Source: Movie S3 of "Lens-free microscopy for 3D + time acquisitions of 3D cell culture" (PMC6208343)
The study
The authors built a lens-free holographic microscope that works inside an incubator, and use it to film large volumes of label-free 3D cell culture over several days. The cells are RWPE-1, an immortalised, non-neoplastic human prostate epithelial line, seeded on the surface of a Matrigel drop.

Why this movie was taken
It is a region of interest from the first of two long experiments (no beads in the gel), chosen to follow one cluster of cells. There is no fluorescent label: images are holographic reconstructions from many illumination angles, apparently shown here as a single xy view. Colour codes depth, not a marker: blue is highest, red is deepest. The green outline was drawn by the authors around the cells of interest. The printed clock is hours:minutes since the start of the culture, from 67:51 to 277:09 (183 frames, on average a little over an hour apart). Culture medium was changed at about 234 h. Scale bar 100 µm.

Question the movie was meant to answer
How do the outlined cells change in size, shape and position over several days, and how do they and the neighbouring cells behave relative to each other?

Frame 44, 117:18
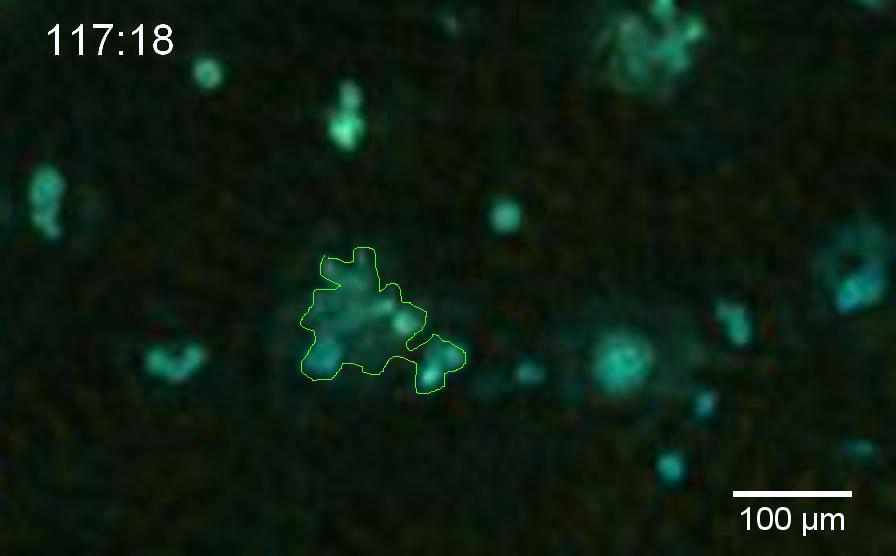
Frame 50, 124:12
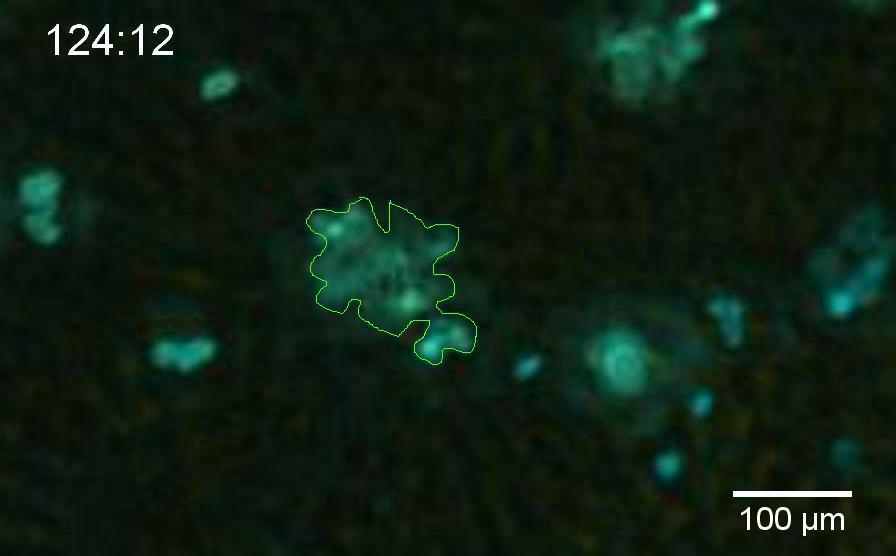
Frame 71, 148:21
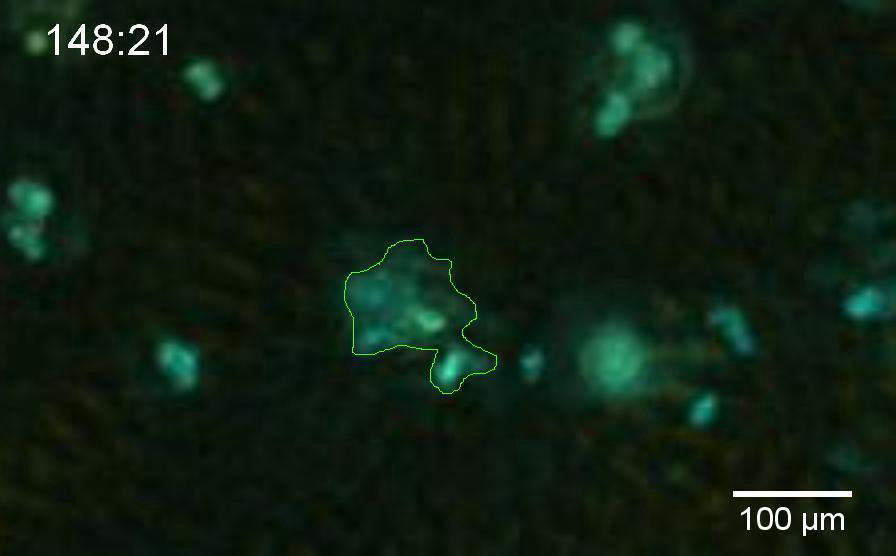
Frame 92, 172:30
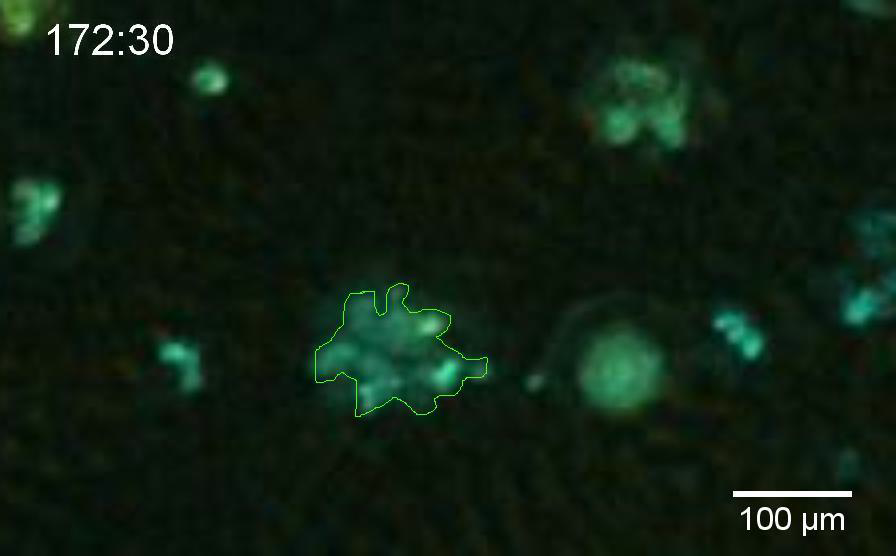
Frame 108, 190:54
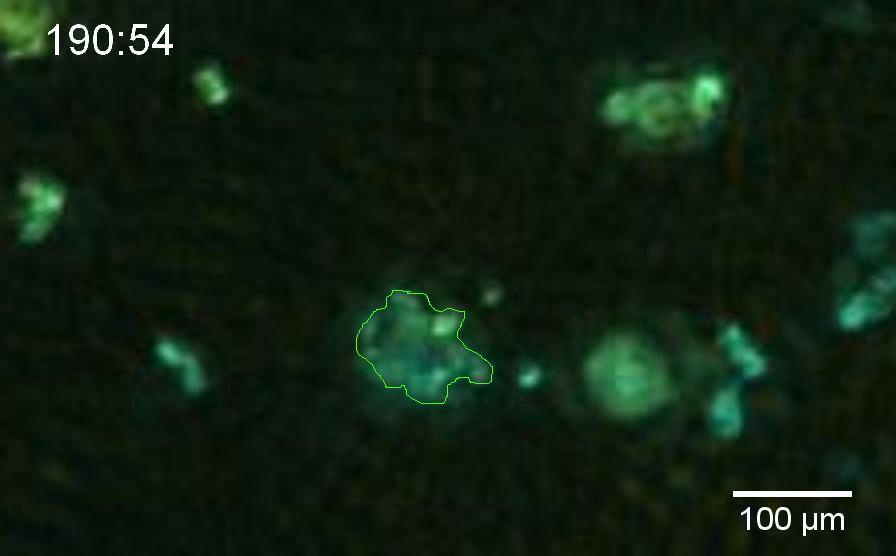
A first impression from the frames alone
A bright spot stays almost fixed inside the outlined group for about a week while the group remodels around it. Seen: from about 109:15 a compact bright spot can be followed in nearly every sampled frame to 277:09. It drifts by only about 50 µm overall, and by roughly 5-10 µm after 190:54. Meanwhile the group merges its two domains, opens and closes notches, rounds up and extends arms. Late in the movie the spot is coded slightly deeper than much of the group. The notes proposed the lower-right lobe as anchor and then lost it at 204:42; this spot is a more lasting candidate. Inference: it could be a cell or small cell knot with strong integrin attachment, a plug pushed into the gel, or an inert dead cell or debris around which the others circulate. An anchor would explain why the group stops travelling although its edge stays active.

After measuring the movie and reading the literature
A nearly still bright body in a changing cluster
In one cluster of prostate cells filmed for days, a small bright body was first dragged along and then stayed nearly still for about six days while the cluster reshaped, but such long-lasting bodies are common in this culture and nothing shows that this one holds the cluster in place.

The tests that would decide the anchor idea (ablation, adhesion or viability labels, z tracking) cannot be run on these files, and the test of whether the spot is unusual came out against it. In Movie S1, with the target recovered as a positive control at 109 frames, 10 of about 45 other objects held a focus at least as long-lived, and 21 held one of 70 frames or more. Many of these are static cells side by side; one object at x620 y348 looks like the target, with a bright focus at the rim of an aggregate.

What is seen is one spot in one cluster. It can be followed from frame 37 to the end of S3. Until about 135 h it is carried 36 µm with the retracting group, unlike the bodies around it. In frames 60-108 it moves 8 µm while the outline centroid moves 56 µm. This is the period that best fits the first reader's description. Later the contrast is weak: in frames 108-145 spot and centroid move 9 and 8 µm, and in 160-183 the spot moves more than the centroid, partly because of tracker hops. S1, which has no drawn outline, gives 9.8, 7.1 and 5.5 µm for three successive periods and no shift beyond a voxel at the medium change. The local pattern stays correlated at about 0.9 over 30 frames against 0.39-0.58 elsewhere, though the best other patches reach 0.70-0.85.

The most likely explanation is a long-lived, poorly motile body attached to gel or to the settled base of the cluster. It is not strictly gel-fixed, since it outpaced background bodies in three intervals. It is off-centre and for a time forms its own lobe, which argues against a lensing artefact. Living, quiescent and dead cannot be told apart.

As an anchor it has little support. It was dragged early, the group shifted around it later, and a second focus in the lower-right lobe was equally persistent in frames 60-100 before it was lost. Being still is also what a passenger stuck to the gel would do. The depth claim fails because two colour measures disagree, and depth colour drifts across the whole field.

The paper shows this cluster in Fig 3d,e only to 132 h and as one object; it describes cells fixed in Matrigel outside aggregates. The nearest other paper opened, on intestinal organoids that fuse, rotate or migrate, has no such internal body in the passages read. What remains new is small: one such body inside one cluster.

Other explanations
1. Anchor that stops the group (a causal claim that can overlap the best explanation): about 8%. Needed tests, not possible with these files: ablation, adhesion label, force or z tracking. For: the group stays around it. Against: it was dragged 36 µm; the centroid moved 56 µm while it stayed; after frame 108 spot and centroid move similarly; a second focus in the lower-right lobe was as persistent in frames 60-100; persistent foci are common.
2. Dead cell or debris (subtype of the best explanation) versus living quiescent cell or knot (the other subtype): cannot be separated without a viability label.
3. Different cells taking turns: about 15%. For: hourly sampling, hops at 156-164. Against: no gap, median step 1.2 µm.
4. Lensing or reconstruction artefact: about 5%. For: rings around round aggregates. Against: 25-33 µm off-centre, forms its own edge lobe in frames 74-90. S1 shares the reconstruction, so this is not closed.
5. Drawn outline: excluded by S1.

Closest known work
PMC6208343 (source, opened): same cells and movie; describes cells fixed in the Matrigel and fixed clusters, outside a remodelling group. Left as new: only that one such body sits inside this cluster for days.
PMC6514079 (opened, selected passages): chicken intestinal organoids in Matrigel fuse, rotate, and about one in ten migrate. Same: epithelial groups that move, fuse or stay. Differs: no persistent internal body in the passages read.
PMC9301336 (abstract only): hemidesmosomes anchor prostate epithelial cells stably; a possible mechanism, not a test.
PMC11285874 (abstract only): internal flows in confined adherent aggregates.
PMC9465044 (abstract only): apoptotic cell extrusion in breast acini.

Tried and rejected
First outline segmentation gave areas of 0 and was replaced (154 frames usable, outline fill mixed with threshold). Two S1 surveys returned nothing, so they count for nothing; a third worked and recovered the target as positive control. It went against my first view that the spot's persistence is unusual. My earlier statement that the spot moves no more than gel-fixed bodies was wrong for three intervals and is withdrawn. S3 could not be matched in S5 (0.18-0.23), so no second reconstruction was tested. Two depth measures disagree, so the late-depth claim is dropped. Patch correlation favours any bright compact blob and is only supporting.

